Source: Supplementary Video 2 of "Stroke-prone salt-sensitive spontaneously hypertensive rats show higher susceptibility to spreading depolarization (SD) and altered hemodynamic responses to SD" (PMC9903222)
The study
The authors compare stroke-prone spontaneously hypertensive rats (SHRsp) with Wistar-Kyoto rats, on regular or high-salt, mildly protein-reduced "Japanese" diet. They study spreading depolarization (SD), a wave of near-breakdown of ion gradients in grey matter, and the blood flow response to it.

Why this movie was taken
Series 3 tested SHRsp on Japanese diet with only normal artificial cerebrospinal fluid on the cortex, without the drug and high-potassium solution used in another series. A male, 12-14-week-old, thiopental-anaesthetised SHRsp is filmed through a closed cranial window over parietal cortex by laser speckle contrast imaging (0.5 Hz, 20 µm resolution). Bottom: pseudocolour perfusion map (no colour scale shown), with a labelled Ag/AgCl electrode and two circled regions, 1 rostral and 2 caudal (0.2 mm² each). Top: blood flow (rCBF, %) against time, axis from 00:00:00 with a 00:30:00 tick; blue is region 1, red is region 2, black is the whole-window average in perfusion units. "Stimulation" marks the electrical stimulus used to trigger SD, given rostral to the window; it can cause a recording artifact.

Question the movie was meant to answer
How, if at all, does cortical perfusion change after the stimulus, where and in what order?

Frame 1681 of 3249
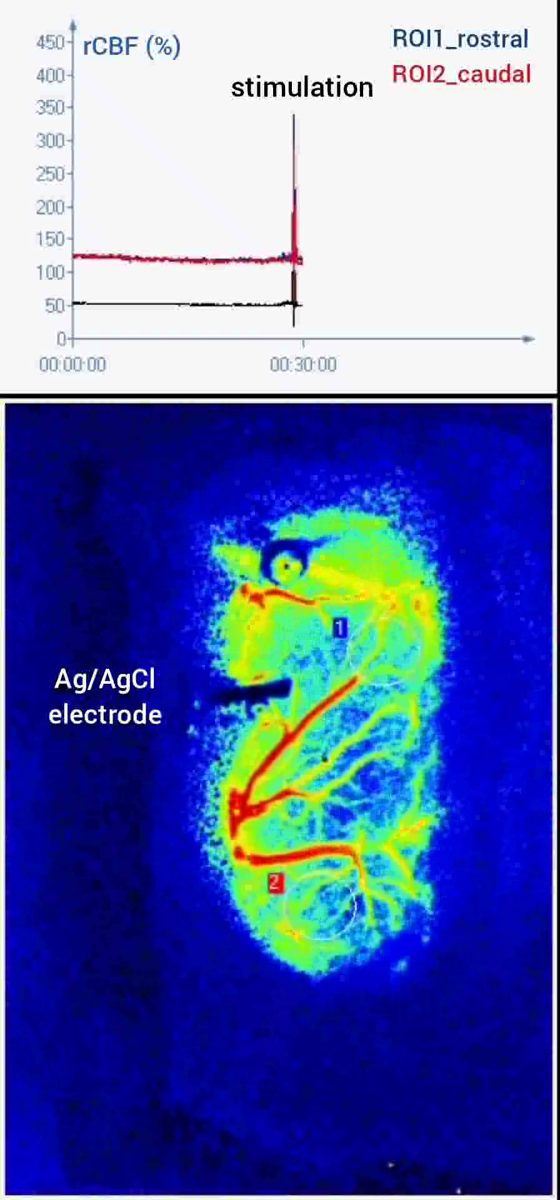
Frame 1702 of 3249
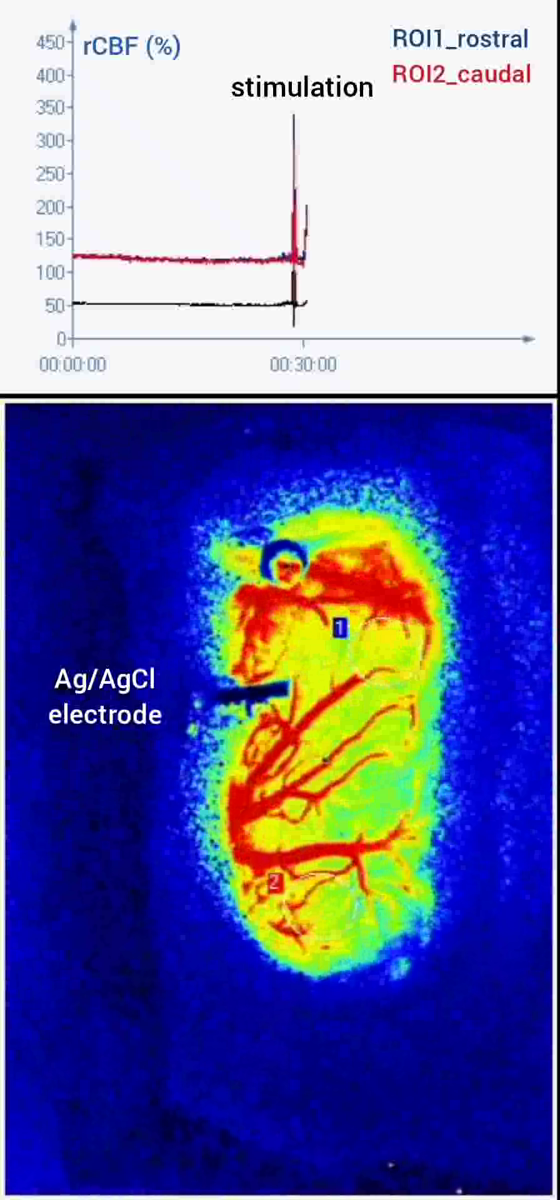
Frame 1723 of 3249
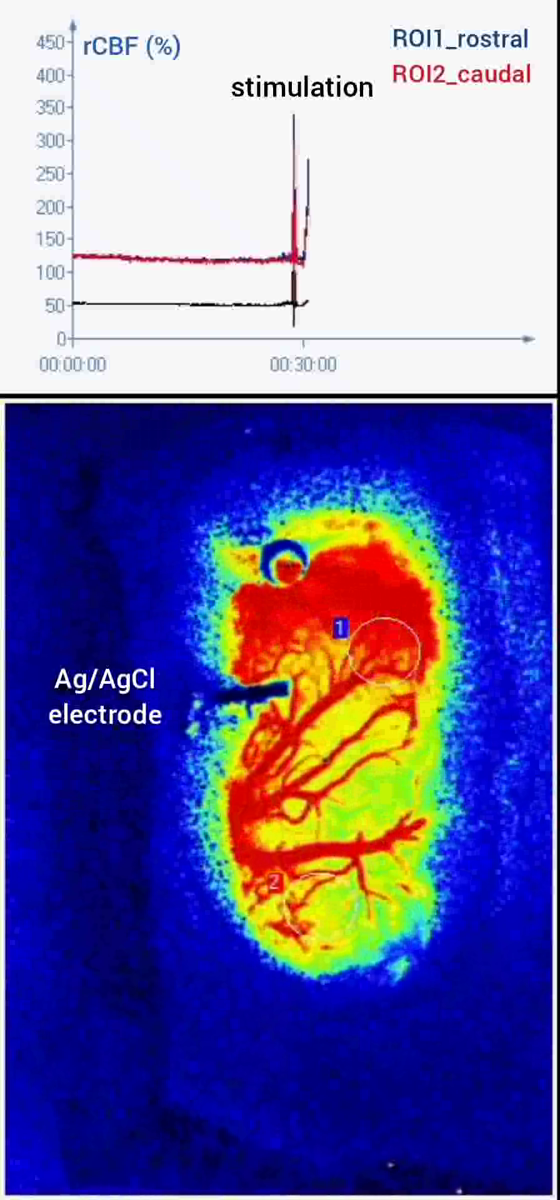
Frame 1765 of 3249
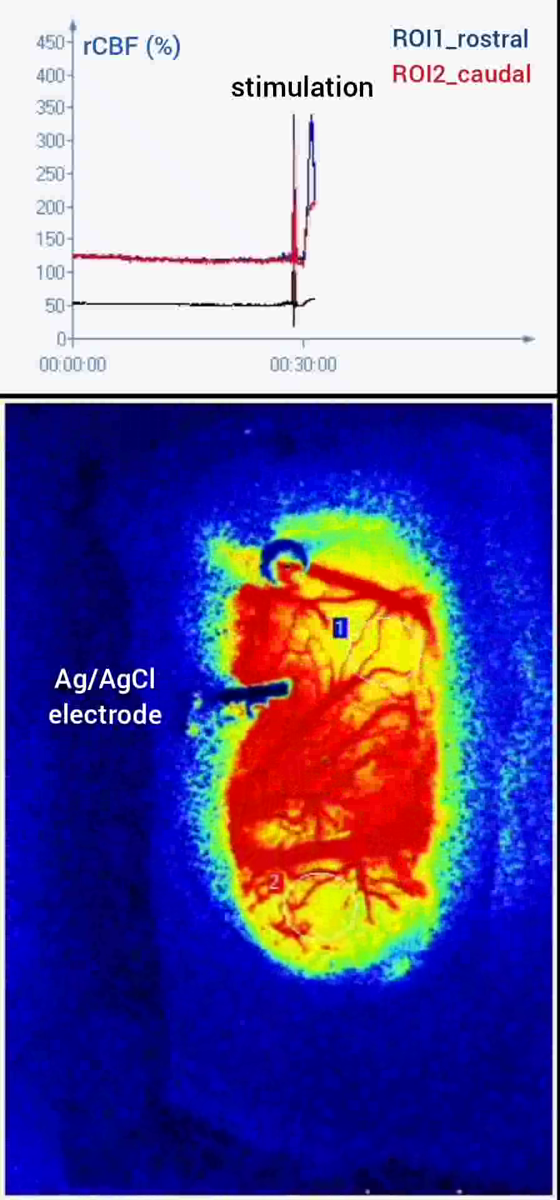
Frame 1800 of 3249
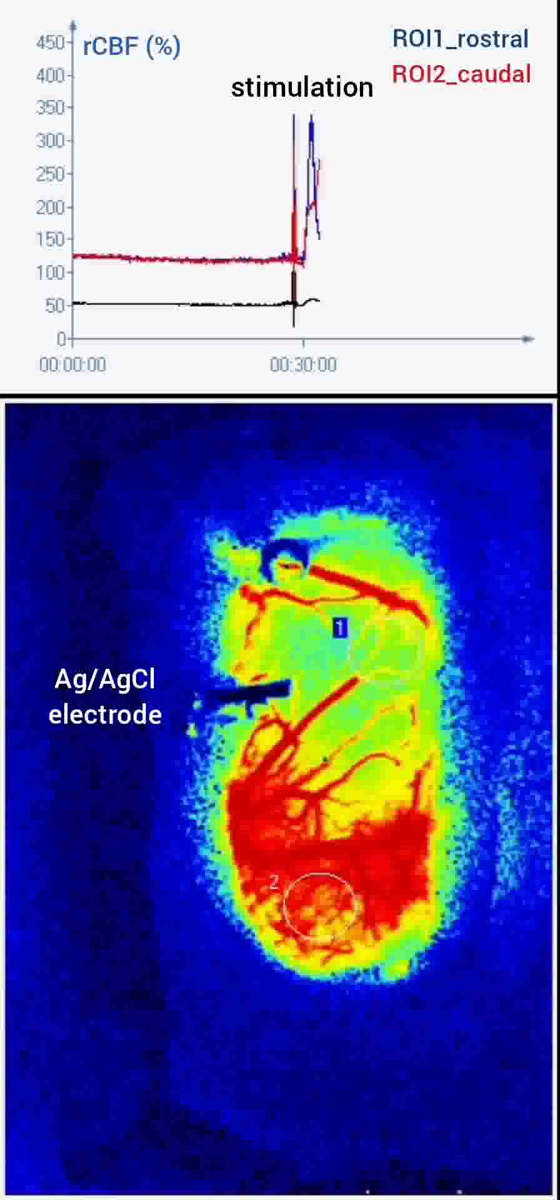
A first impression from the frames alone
A fast hyperemia reaches caudal cortex about a minute before the dense band and holds as a stable shoulder. Seen: between frames 1681 and 1702 both regional traces climb together to about 200%. Region 2 then holds a shoulder near 200-210% while the dense band is still around region 1 (frames 1723-1765), and only later takes a second step to about 270%. In frame 1702 the early rise is tree-shaped: the convergence trunks, their side loops and fine twigs in region 2 light up, while parenchyma on the opposite margin lags. Established: SD travels at millimetres per minute, too slow for this early step, and pial arterioles can conduct dilation along their walls. Inference: an upstream arteriolar tree dilated ahead of the depolarization, so tissue was pre-dilated before SD arrived. The caudal twigs are unlikely simply to drain the rostral focus, which argues against a purely venous explanation. A pressure rise, arousal-type systemic response or scattered light could still contribute.

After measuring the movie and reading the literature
Blood flow jumps ahead of the spreading wave
After a stimulus in one hypertensive rat, blood flow rose across nearly all of the window within about 20 seconds, and the far end then stayed on a plateau for over a minute until a slow band of maximal flow arrived; why it did so was not tested.

The cause of this event is untested: caudal DC potential, arterial pressure and vessel diameter are missing, and so is a stimulus without spreading depolarization (SD). The count is one normal hyperemic response in one rat.

Seen. The first reader noticed that caudal cortex brightened long before the dense band of hyperemia reached it. That is correct. After inverting the colour map, both regions rise together between frames 1681 and 1699. The caudal region then creeps upward for about 70 s and takes a second step from frame 1771. The authors' red trace has the same shoulder, 200-210% before a 270% peak. The dense band crosses in rostral-to-caudal order. The first step crosses roughly ten times faster, though its fit is poor, and leads the band caudally by 80-100 frames, 85-108 s.

The first step is not one flash. The rostral edge leads, left and middle cortex follow, and the right margin lags by several more seconds. It comes about 75-80 s after the stimulus. These features make a body-wide pressure surge less likely, but do not exclude it. Bone below the window is flat while bone at the other margins rises somewhat, so scattered light may add a little there.

Against the reader's mechanism: vessels were not seen to rise before tissue. Low-flow tissue reached half of its step at frame 1689.1, vessel pixels at 1692.2, in a test biased by saturation. The converging trunks may be veins, because the set-up drawing suggests that left is medial. A right-caudal vessel that skipped the step had been declining beforehand, so it says little. Caudal flow had also sagged slightly beforehand.

Inferred. The best account, about 60%, is vascular: shared or conducting vessels dilate and deliver flow before the depolarization arrives. Which vessels, and by which signal, is unknown.

The legend describes a response that slowly propagates, and I found no passage on the fast step. Figure 1b has a notched upstroke in a different experiment. SD speed was computed from the appearance of the hyperemic front at two regions. In this recording first onset would give almost no delay; nothing shows that the authors used it so.

The nearest paper I opened, PMC6856663, discusses upstream-conducted dilation with SD. It cites Brennan 2007, whose title already names distinct vascular conduction; I could not read it. What is left is the timing of a caudal plateau in one animal. The only other movie, of spreading ischemia, cannot test it.

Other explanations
1) Arterial pressure or arousal surge, about 20%. For: large, almost simultaneous rise; hypertensive strain; pressure for this animal unavailable. Against: about 75-80 s after the stimulus artefact (f1603-1615); rostral edge leads and right margin lags; a rise from about 115% to 200% would need a very large surge (inference). Regional lag could also arise if territories autoregulate differently, so it is not excluded.
2) Purely venous drainage of the rostral focus, about 5%. For: trunks may be veins. Against: ROI2 tissue rises as much as ROI1 in index units.
3) Scattered light, motion or colour-scale artefact, about 7%. For: bone margins rise. Against: the step is in the authors' traces, the bone change is small in absolute terms, and bone below the window stays at 0.007-0.008. The true stimulus artefact lifted bone in all four areas (left 0.007 to 0.045).
4) The depolarization itself moved that fast, or a second deep or lateral front, about 8%. Against: far faster than millimetres per minute, and one ordered band follows. Not excluded without DC recording at ROI2.

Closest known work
Nearest paper opened: PMC6856663 (keyword passages), LASCA in rat, discusses retrograde, upstream-conducted pial dilation with SD. Same: the proposed mechanism. Different: the passages read show no two-step flow rise with a caudal plateau. That timing in this one recording is what is left as new.
Probably nearest of all, but not open and not read: Brennan et al. 2007, J Neurophysiol, 'Distinct vascular conduction with cortical spreading depression', seen only as a citation in PMC6856663 and PMC10903093. From memory it reports dilation conducted along surface arteries faster than the parenchymal wave. A lead, not a test.
Also searched by keyword: PMC9714680 (rat ultrasound, 3.49 mm/min, 15-s frames), PMC10454766 (mouse laser speckle), PMC3743836, PMC10903093: no fast pre-step in the passages read. PMC9012276: no match. PMC5500297 and PMC5500293 are not in the open collection.

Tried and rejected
Bone controls for scattered light: mostly against it, but margins rise. Stimulus artefact: rejected on timing and space. Vessel-first onset: did not support the claim, inconclusive because of saturation and 6.4-s sampling. Trunk width: above index 0.8 grows from 18 to 36 px (f1675-1723), but blooming on a saturated scale cannot be separated from dilation. Pixel scale from image texture: ambiguous because of compression, so speeds are given as a ratio. Video 1 as replication: unsuitable. My earlier claim that one vessel 'keeps falling' during the step was too strong and is withdrawn.

